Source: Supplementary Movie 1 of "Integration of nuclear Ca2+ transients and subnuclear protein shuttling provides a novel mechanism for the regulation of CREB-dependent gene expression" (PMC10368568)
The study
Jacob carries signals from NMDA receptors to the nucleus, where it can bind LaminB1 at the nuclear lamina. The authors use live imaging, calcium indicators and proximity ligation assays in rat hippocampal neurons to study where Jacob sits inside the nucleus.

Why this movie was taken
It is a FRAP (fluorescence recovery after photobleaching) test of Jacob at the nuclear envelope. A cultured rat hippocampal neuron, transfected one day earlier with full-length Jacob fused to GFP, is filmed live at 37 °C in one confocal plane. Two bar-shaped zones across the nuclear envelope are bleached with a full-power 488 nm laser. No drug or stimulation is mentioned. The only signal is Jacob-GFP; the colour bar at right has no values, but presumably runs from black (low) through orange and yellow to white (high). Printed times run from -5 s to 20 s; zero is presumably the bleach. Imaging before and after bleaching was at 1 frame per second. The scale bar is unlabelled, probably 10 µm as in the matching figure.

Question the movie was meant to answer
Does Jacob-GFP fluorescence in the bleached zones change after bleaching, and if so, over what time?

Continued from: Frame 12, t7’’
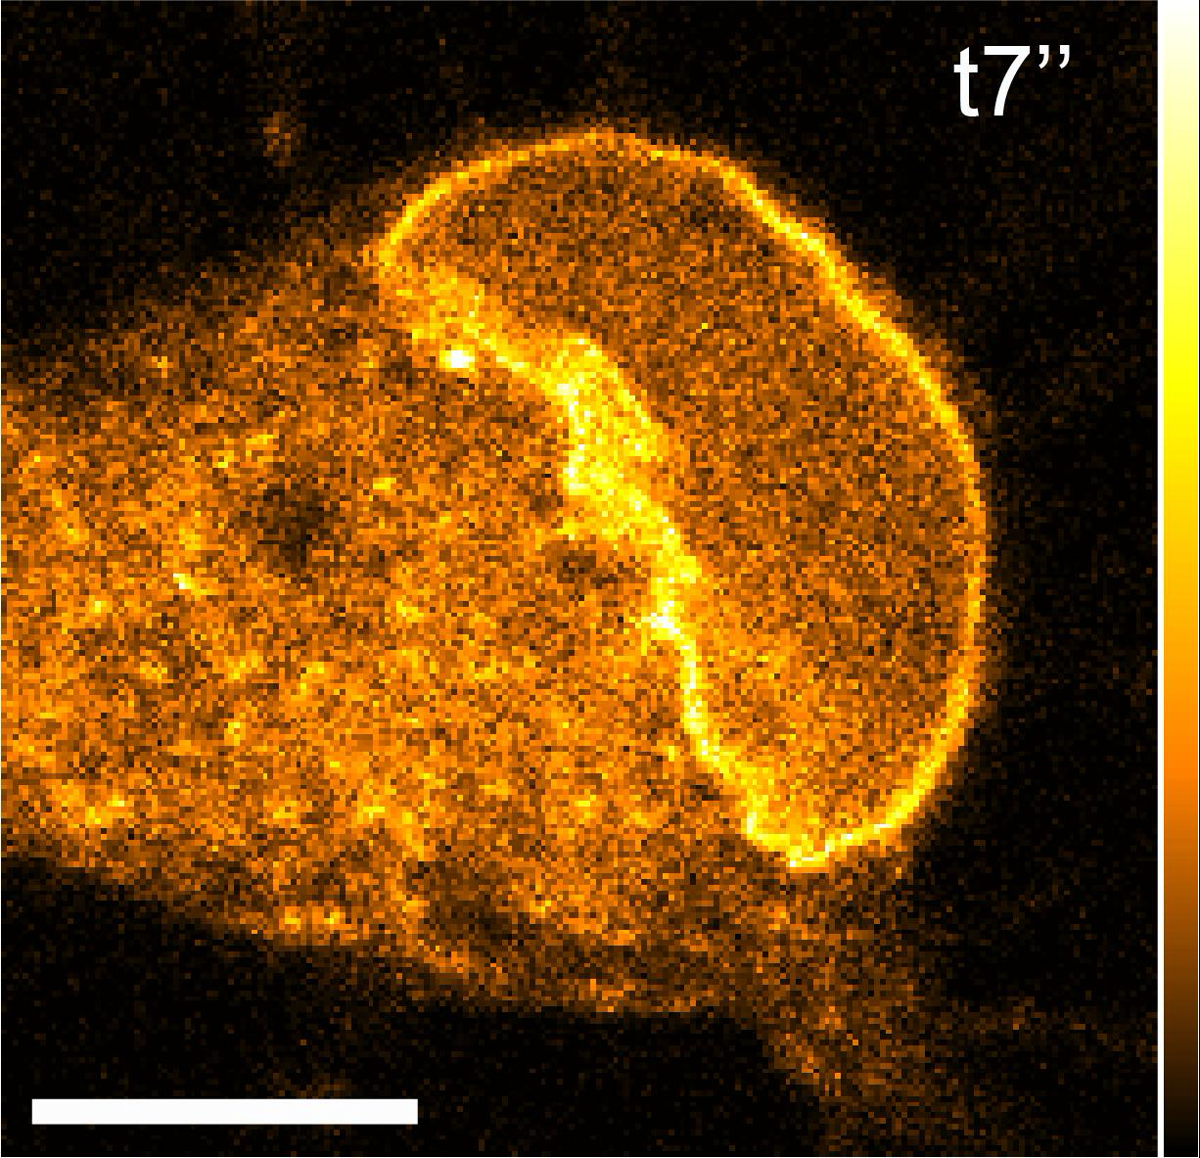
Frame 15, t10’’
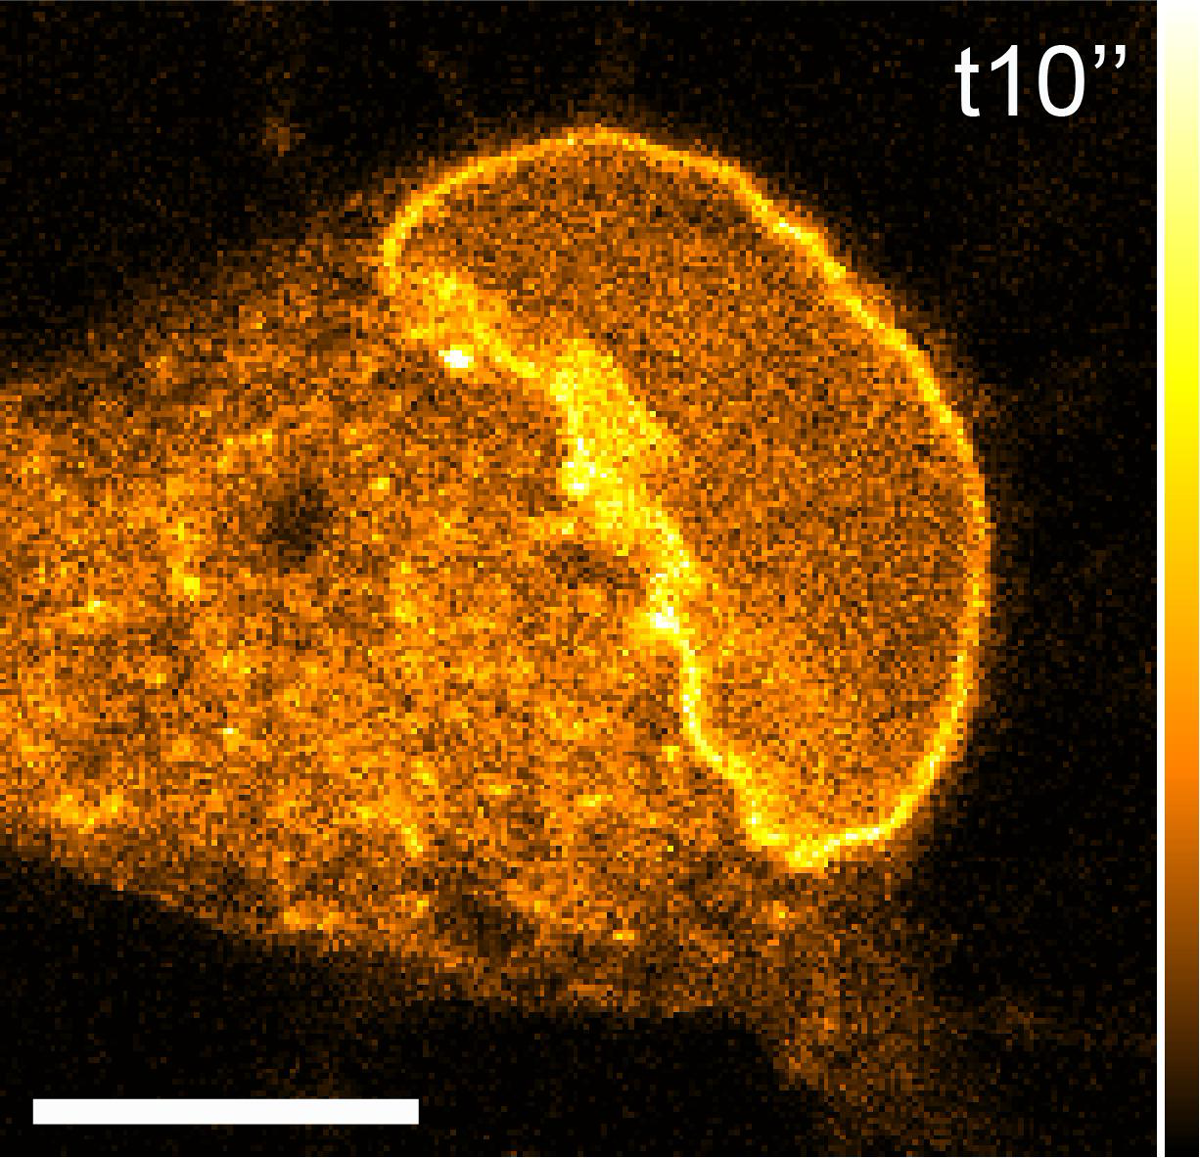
Jacob is still returning to the bleached envelope, though more slowly than at first. From t7'' to t10'' the rim in both zones rises from about 45% to about 51% of its original brightness. Fluorescent molecules are therefore still arriving faster than they leave, and exchange is not yet in balance. The zones remain dimmer than the envelope between them.

The nucleoplasm beside the zones has nearly caught up with the middle of the nucleus, so fluorescent Jacob is now available right next to the rim. The rim still lags behind this pool, which suggests that binding and release at the envelope, more than travel through the nucleus, now set the pace. The whole nucleoplasm brightens around t8'' and partly falls back while the rim between the zones dims and the cytoplasm does not change. A slight focus shift explains this better than Jacob entering the nucleus.

With bleached molecules spread through a limited nuclear pool, the rim would not be expected to regain its original brightness soon, even if all its Jacob were mobile. A shortfall is therefore not proof of a fixed fraction. The bright spot beside the folds persists, but if it is cytoplasmic, that says little about its exchange, because the cytoplasm was hardly depleted.

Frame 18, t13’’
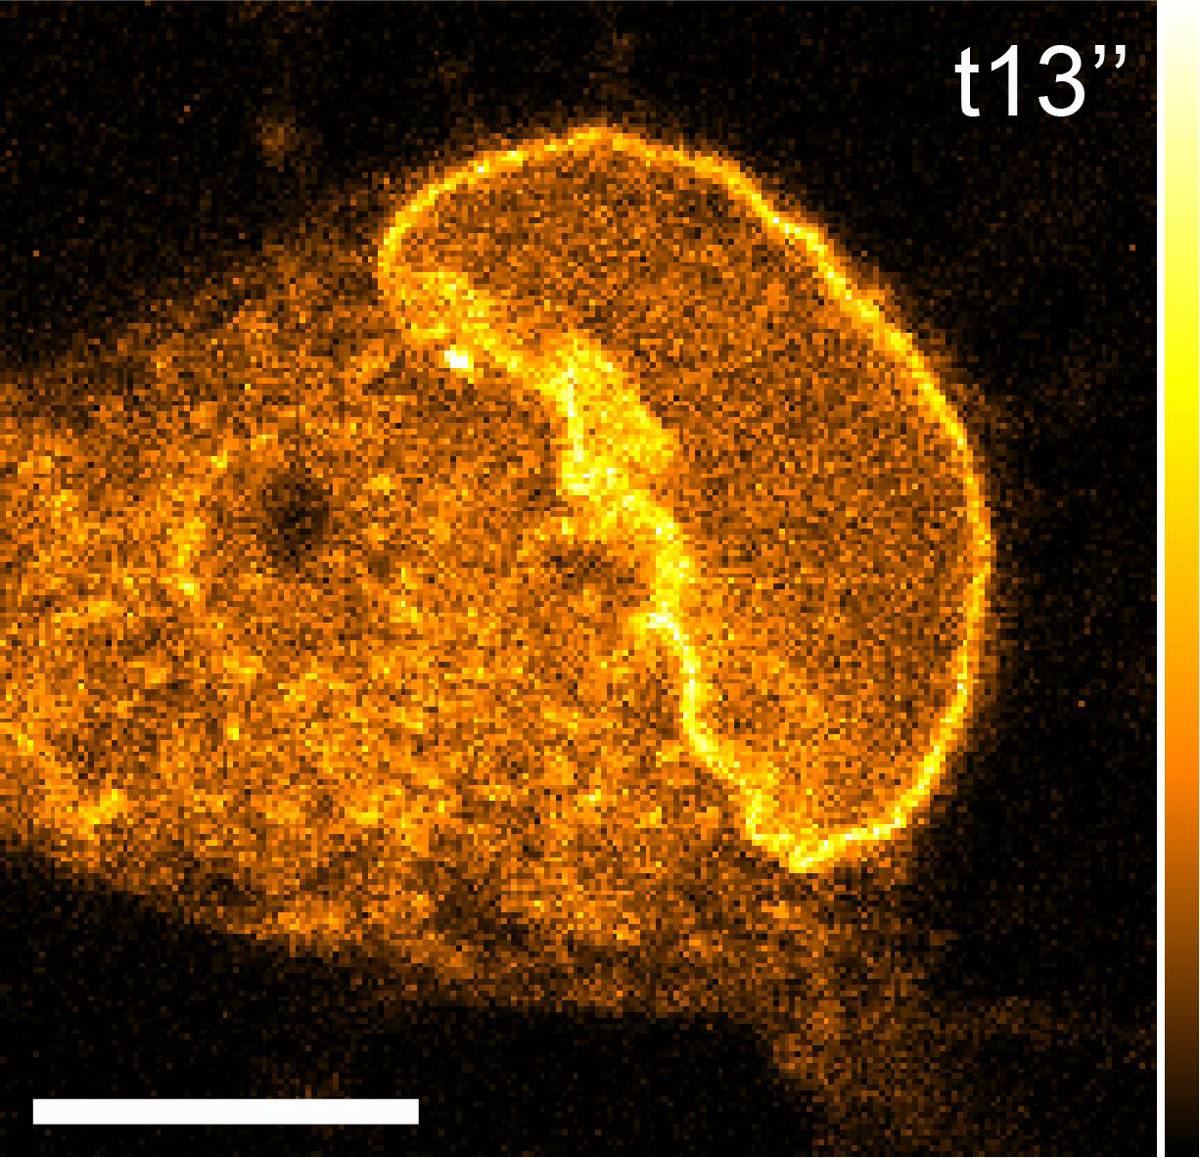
Jacob keeps coming back to the bleached envelope: between t10'' and t13'' the rim in the zones rises from about 51% to about 55% of its original brightness. A little of this could be focus returning, since the envelope between the zones brightens slightly too, but the zones still gain on it overall. They remain dimmer, so exchange is continuing and has not reached a plateau.

The nucleoplasm beside the zones no longer brightens, at about three fifths of its starting level. The rim is thus still filling next to a supply that has stopped rising, as expected if slow steps of release and binding hold the rim behind its surroundings.

The nucleoplasm as a whole shows no refilling, although the cytoplasm beside it remains well supplied with fluorescent Jacob and fades by less than 1% in these seconds. Nuclear import is therefore probably slow compared with exchange inside the nucleus, and the rim's recovery drew mainly on the nuclear pool. In the cytoplasm, the dark gap and the curved streak beside it hold their places.

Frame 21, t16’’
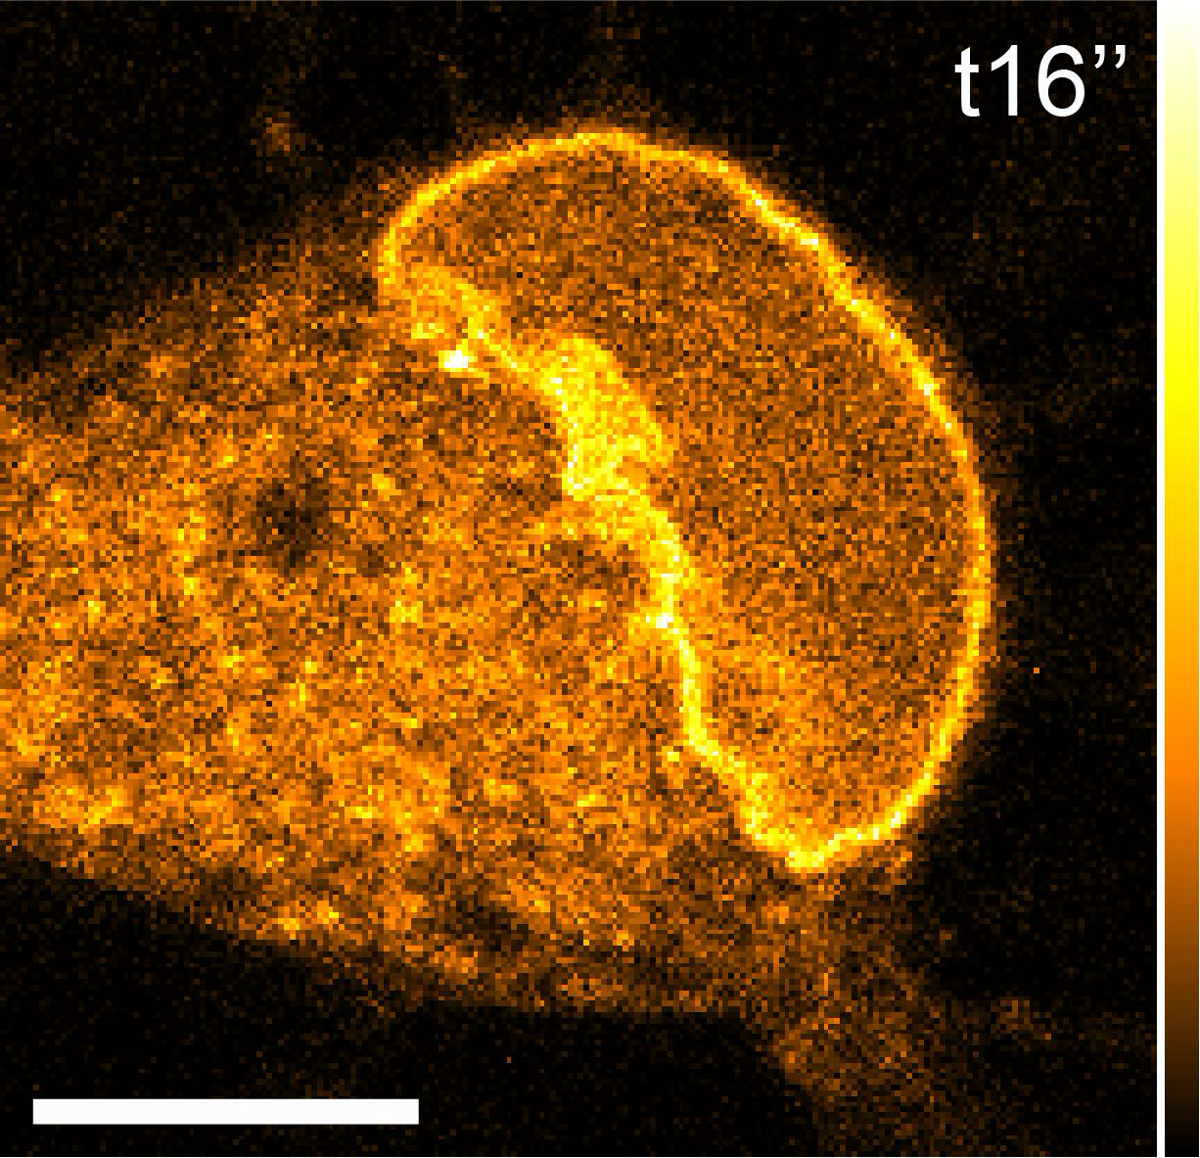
Jacob is still slowly replacing darkened molecules in the bleached envelope. From t13'' to t16'' the rim in the zones gains about another three percentage points, to about 58% of its original brightness, while the envelope between the zones stays near 70%. The gain is too small to judge between single images but shows when seconds are compared in groups. The rim is continuous, but its bleached stretches are still slightly dimmer than their neighbours.

The nucleoplasm shows no refilling. Its brighter area beside the indented side, at the end farthest from the zones, is still there. It was present before the bleach, so a local contribution is likely, such as Jacob on sloping envelope just outside the focal plane. It has also kept a larger share of its fluorescence than the nucleoplasm beside the zones, which could mean that the Jacob there exchanges more slowly or that mixing is not quite complete.

The folds keep their places, with small changes in their detail that could be slight envelope movement or focus drift. They do not show Jacob being gained or lost there.

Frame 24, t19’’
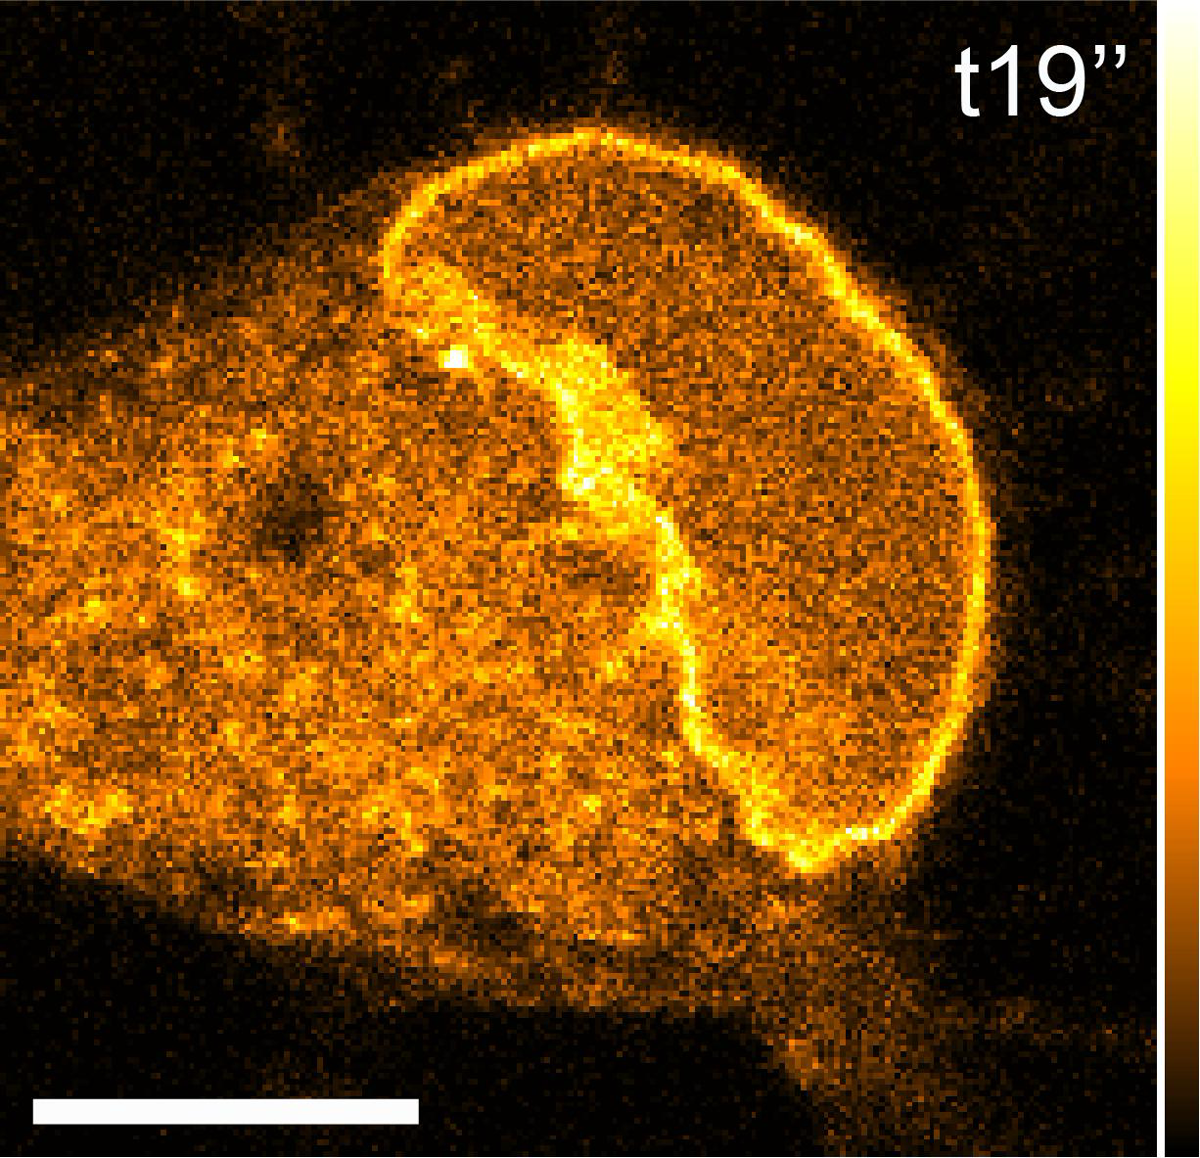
Jacob continues to fill in the bleached envelope, now very slowly. From t16'' to t19'' the zone on the side of the nucleus facing away from the cytoplasm gains a few percentage points, while in the other zone any gain is within the flicker between seconds. Both stand near 60% of their original brightness and appear as shallow dips beside envelope at about 70%.

If most of the rim's Jacob were held fixed, the zones would have stayed close to the fifth or so left after the bleach. They have instead nearly reached the level of the depleted nucleoplasm beside them, also about 60% of its start. Most rim Jacob in the zones therefore probably turns over within several seconds, consistent with brief, repeated binding to LaminB1 or another envelope partner. The unbleached rim still holds more of its fluorescence than the nuclear pool, above all at the end farthest from the zones. That could be a slower fraction of Jacob, but the brighter nucleoplasm there could also help maintain it.

The movie does not identify the binding partner. The nucleoplasm still shows no clear refilling. The cytoplasmic gap, the streak beside it and the bright spot by the folds also hold their places.

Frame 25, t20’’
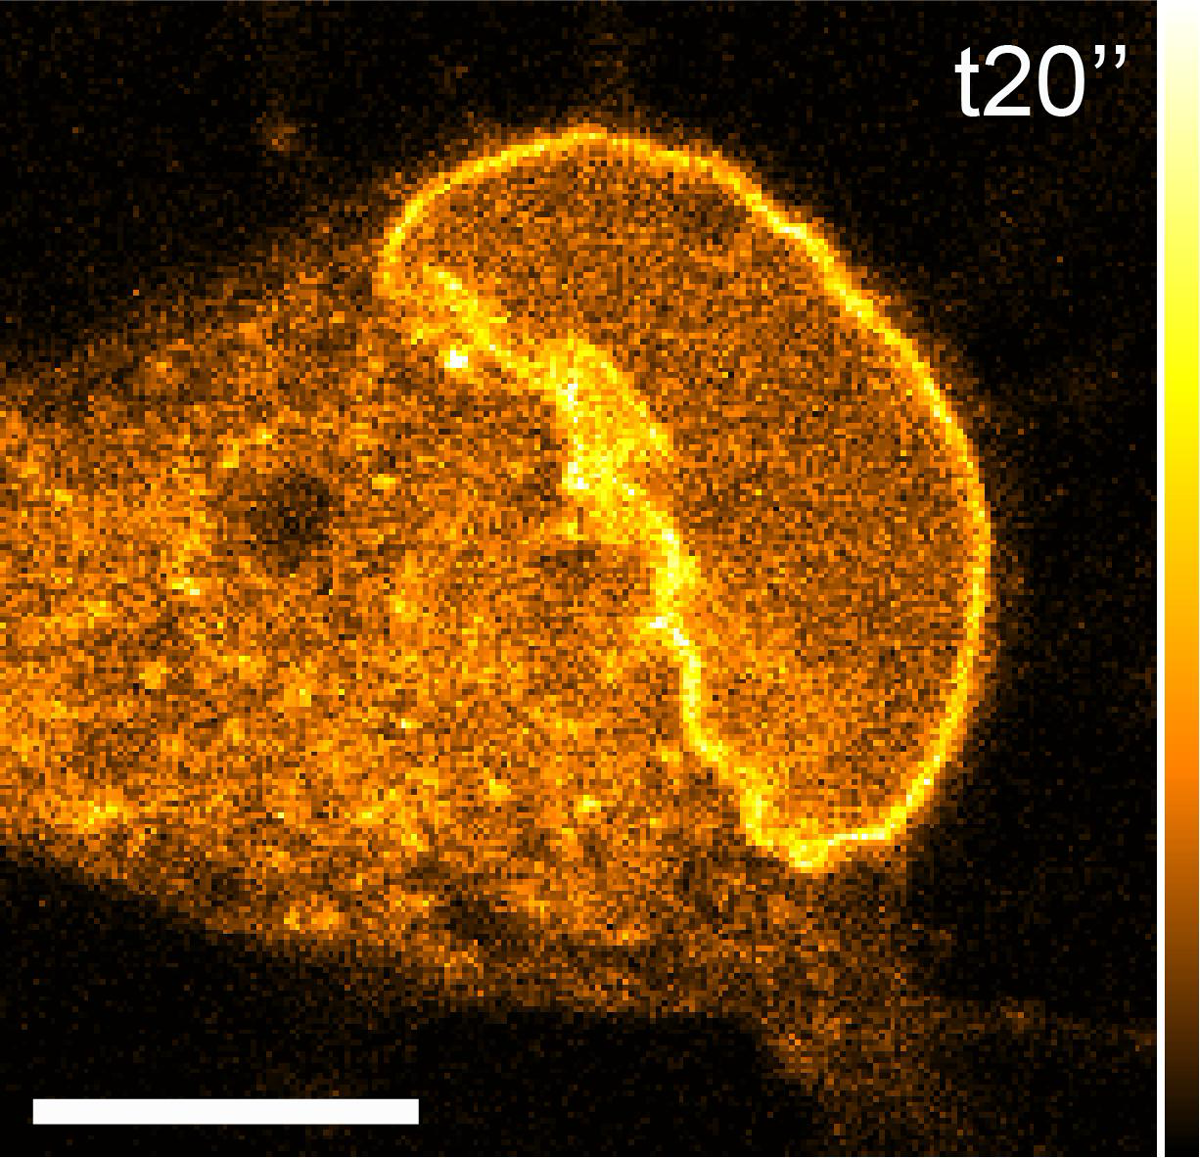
Jacob-GFP at the envelope shows no resolvable change over this last second: the rim is continuous through both former bleach zones, at about three fifths of its original brightness and still slightly dimmer than the envelope between them. In this cell, then, fluorescence does return to the bleached envelope. It was clear within two seconds, was about half complete within roughly 5 to 7 s of the first image after the bleach, and was still creeping up in the last ten seconds. Jacob at the rim therefore probably comes and goes, drawing mainly on the nuclear pool, and does not form a fixed coat. Such turnover would let Jacob gather at the lamina while staying available to the nucleoplasm, though the movie does not test that function.

The zones end close to the share of fluorescence left in the nearby nucleoplasm, which is the level expected if nearly all the Jacob there can exchange. A slow fraction cannot be excluded, because the recovery had not clearly levelled off. The folds, bright spot and cytoplasmic gap show no change that would mean Jacob moving between compartments.

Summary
In this hippocampal neuron, Jacob-GFP fills the cytoplasm and nucleoplasm and concentrates at the nuclear edge. Before the bleach (-5 to -1 s) that distribution was steady apart from slight dimming of the rim. By 1 s, the laser had cut two stretches of envelope to a little over a fifth of their brightness. The nucleoplasm (to about 60% on average) and the rest of the rim had dimmed too, while the cytoplasm had hardly changed.

A faint rim crossed both zones by 2 s. It reached about 38% of its original brightness at 4 s, 45% at 7 s, 51% at 10 s and about 60% at 18 to 20 s, slowing but not clearly stopping. It returned along each zone's full length as the unbleached rim between the zones dimmed somewhat. The nucleoplasm beside the zones stopped brightening after about 8 to 10 s, while the rim went on filling. Jacob therefore probably binds and leaves the envelope over several seconds, trading mainly with the nucleoplasm, and binding and release set the later pace. LaminB1, known to bind Jacob, is a plausible anchor, though blocking the exporter CRM1 also removes Jacob from the envelope (PMC7802242). This movie does not identify the partner.

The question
Yes, fluorescence in the bleached zones recovers. It is clearly visible by 2 s, about half complete within roughly 5 to 7 s of the first image after the bleach, and still rising slowly between 10 and 20 s. The frames at -1 s and 1 s show the loss, those at 2 to 7 s the fast return, and those at 10 to 20 s the slow approach to the neighbouring rim.

The time is an estimate from one cell. Slight focus changes, imaging fade, clipped rim brightness before the bleach and the dimmed nucleus limit it, and a temporary GFP dark state could add to the earliest recovery. The zones end near the roughly 62% of fluorescence left in the nucleoplasm beside them, so the shortfall does not prove a fixed fraction. The unbleached rim stays somewhat brighter (about 70% between the zones, nearly 80% at the far end), so a slower fraction is not excluded. Lamins take hours to recover in other cells (PMC539277), so Jacob is not simply built into the lamina.

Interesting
1. The nucleoplasm does not refill through 20 s beside a barely depleted cytoplasm. Import is probably slow relative to exchange inside the nucleus (fairly confident: the cytoplasm faded by only about 2% after the bleach, so fade could hide little). Bleach the whole nucleus and follow it for minutes, with and without NMDA receptor activation or importin block.

2. The nucleoplasm is about a quarter brighter beside the indented side, at the end farthest from the zones, before the bleach, and remains brighter at 20 s. Its presence beforehand argues against unfinished mixing alone. It could be sloping envelope out of focus or local Jacob enrichment (unsure which). Take z-stacks with a lamin marker and an inert nuclear fluorescent protein.

3. A compact spot beside the folds stays bright while the nearby rim dims. It may be a Jacob-rich cytoplasmic structure that exchanges little with the nuclear pool, or an aggregate from overexpression (low confidence). Bleach it alone, stain for organelle markers, and check endogenous Jacob.

